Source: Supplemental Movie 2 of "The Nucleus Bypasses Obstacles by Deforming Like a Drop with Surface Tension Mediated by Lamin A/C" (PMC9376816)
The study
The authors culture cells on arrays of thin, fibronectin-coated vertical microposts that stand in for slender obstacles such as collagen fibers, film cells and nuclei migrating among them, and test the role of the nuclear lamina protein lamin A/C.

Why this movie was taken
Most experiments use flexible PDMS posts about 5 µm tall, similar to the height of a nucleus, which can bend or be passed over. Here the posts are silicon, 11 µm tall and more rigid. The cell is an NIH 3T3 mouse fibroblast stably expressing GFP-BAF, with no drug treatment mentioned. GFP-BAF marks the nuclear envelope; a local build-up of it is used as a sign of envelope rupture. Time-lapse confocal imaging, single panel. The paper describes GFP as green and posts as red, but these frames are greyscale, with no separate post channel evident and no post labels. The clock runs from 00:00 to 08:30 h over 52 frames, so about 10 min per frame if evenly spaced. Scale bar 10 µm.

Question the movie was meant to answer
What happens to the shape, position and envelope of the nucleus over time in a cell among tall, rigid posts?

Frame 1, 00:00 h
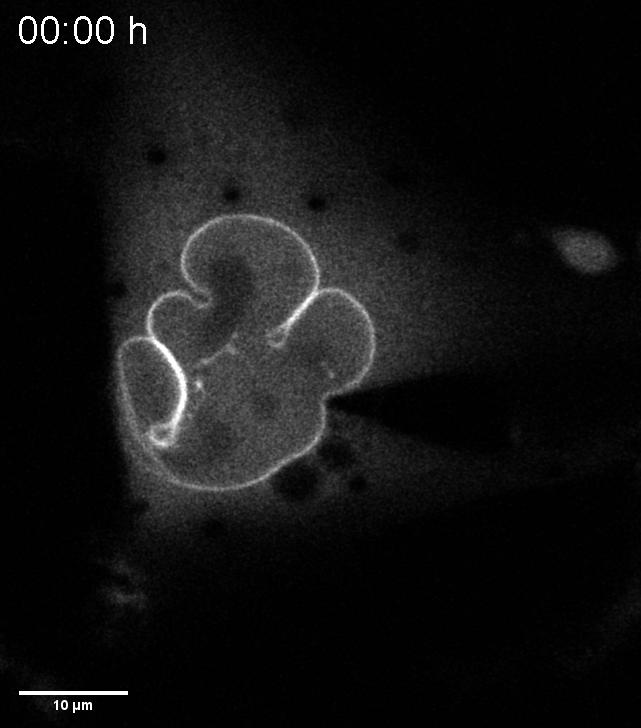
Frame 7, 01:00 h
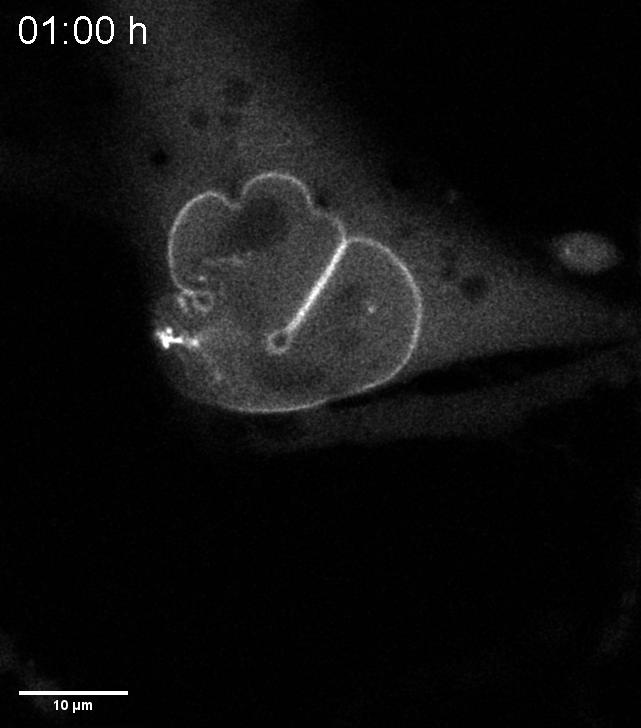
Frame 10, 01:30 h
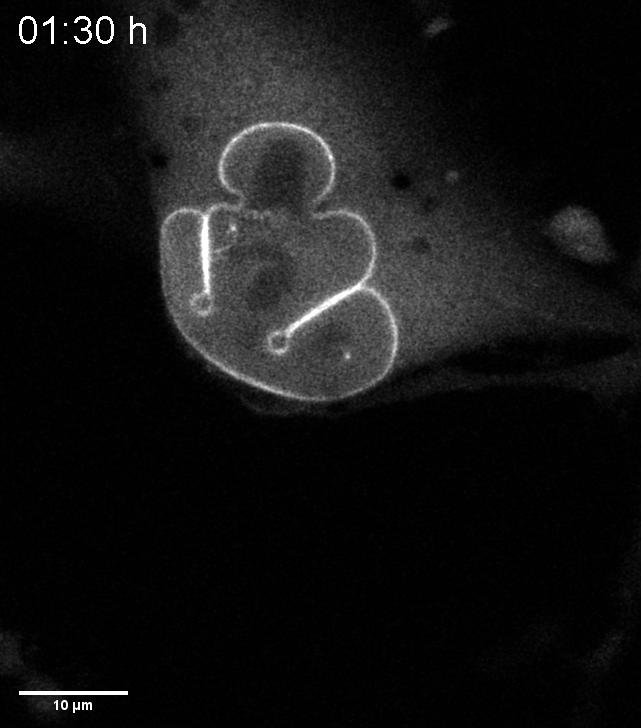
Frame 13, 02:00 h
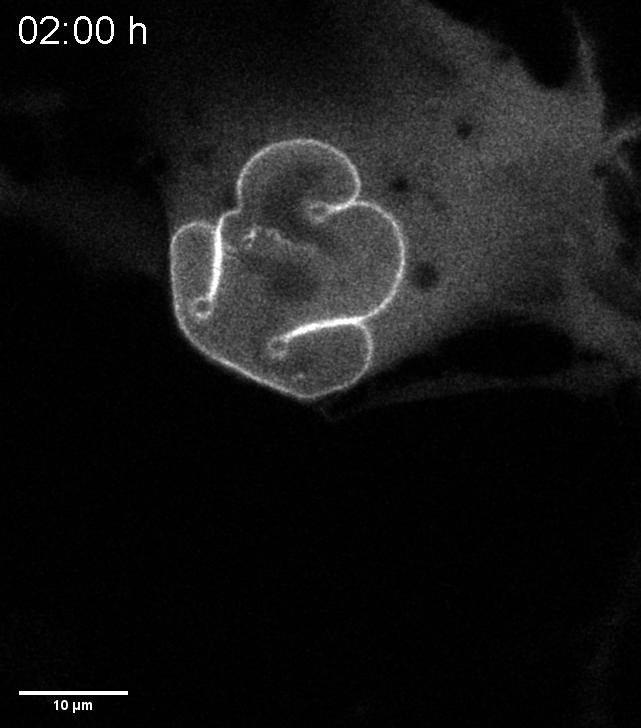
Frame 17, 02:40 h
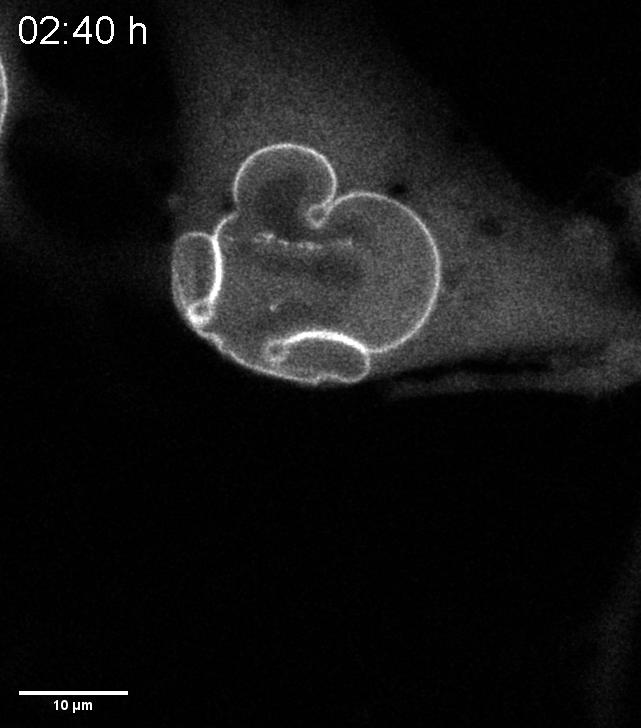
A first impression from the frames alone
The nucleus flows around rigid posts as rounded lobes that close up behind each post, then unwraps without staying entangled. Seen: the rim between posts is smooth and convex, each wrapped post sits in a small loop at the tip of a thin bright cleft up to about 13 µm long, and every such wrap that can be followed before the final frames opens again. Necks of about 7 µm carry rounded lobes at 01:30, 05:40 and 07:40. Established: a lamina with excess area can let a nucleus change shape at low cost until it becomes taut. Inference: the nucleus behaves as a drop with a non-fusing skin, so passage among posts is limited more by how wraps are undone than by bulk stiffness. Posts are inferred from fixed positions.

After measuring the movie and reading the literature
Nucleus slips past posts like a drop
In one mouse fibroblast the nucleus folded around thin rigid posts as rounded lobes and opened up again in 8 of 9 wraps followed, which is real but is the main, already published result of the paper the movie comes from.

The movie cannot test the mechanical half of this finding. It is one plane of one cell, with no force, no z-stack and no lamin-depleted partner, so tension, surface area and the idea that unwrapping limits passage are inferred. The only proxy, mid-plane area, was not constant: it rose to about 551 um2 at frame 23 and later fell to about 410.

The visible half is real. The nucleus meets thin posts, folds round each, and shows rounded lobes between contacts. Of nine wraps followed at six positions, eight opened, after about 0.7 to 3.7 hours; the ninth was still present when the movie ended. Three posts were wrapped twice. The rim is concave over only 15-18% of its length in frames 1-21 and 23-46, lobes fit circles with a residual near 0.04 um, and median radii are 6-7 um. Clefts reach about 13 um.

Some measurements narrow the claim. Curvature within a lobe varies by about a third and radii in one frame differ about threefold, so lobes are rounded but not of one curvature. The 7 um neck is confirmed at 01:30, but came out 9.5 um at 05:40 and an ambiguous 4-5 um at 07:40. Several wraps ended within one or two frames, with bright patches nearby in some, while one shortened steadily from about 15 to 2.6 um before leaving.

In the other movies, wrapping with release is clear in Movie 1, shallow in Movie 5, and mostly wrap only in collagen in Movie 3. Nuclei without lamin A/C in Movie 4 form tails and lasting wraps.

The best explanation is a drop-like nucleus, a tensed lamina around a compliant interior. It rests on the paper's other cells: a force plateau, membranes lining the clefts, wrapped against kidney-bean shapes and loss without lamin A/C. Passage over the posts is unlikely as the main route given 11 um posts and x-z views, but may help some releases.

None of this is new. The source paper has the idea in its title, states it for these silicon posts, and shows this cell in Figure 1H, matching frames 38 to 48. The excess-area argument was published in 2023 (PMC10308086). What is left is a few durations and widths from one cell. It scores low: a confirmed observation that is already the paper's main message.

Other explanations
1. The nucleus mostly passes over posts, with clefts only in this plane: about 0.07 as the main route. Against: posts are 11 um tall while nuclei on 5 um posts were about 4.6 um high (Figure S1A); x-z views show invaginations through the nuclear thickness. For: abrupt releases with bright patches (frames 7, 21-23, 45) and the area jump; Figure S1B shows sliding over on 5 um posts. Height was not measured in this cell.
2. Cytoskeletal moulding or viscous shaping without surface tension: about 0.1; not separable in this movie. Against: shapes form under Y-27632 and blebbistatin and depend on lamin A/C. For: unequal lobe radii and cornered rims in places.
3. Elastic solid: about 0.03. Against: facing walls in contact over 10 um, force plateau.
4. Imaging artefact: below 0.02; clefts persist over many frames and posts sit at cleft tips in the labelled Movie 1.

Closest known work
Nearest: PMC9376816, the source (opened): same movie, same reading. Next: PMC10308086 (opened, passages): constant-area, constant-volume model with excess lamina area predicts nuclei indented by one 1 um post; this supplies the 'excess area until taut' argument. It models one post and no release. Not opened beyond the abstract opening: PMC8730821 (viscous shaping of the nucleus), PMC12910434 (drop-like nuclei in sheared endothelium). Left as new: only descriptive numbers for one cell (8 of 9 wraps opened, durations of about 0.7-3.7 h, a 7 um neck).

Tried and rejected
Threshold segmentation failed; replaced by a ridge filter. Automatic dark-spot mapping found outlying posts but not reliably those under the nucleus. Automatic cleft lengths fall to near zero where the mask misses or the path short-cuts (for example E at frames 37-38), so only consistent runs are quoted. Chord neck test worked at 01:30 and 01:40, failed at 05:40, ambiguous at 07:40. Mid-plane area was rejected as a test of constant lamina area.

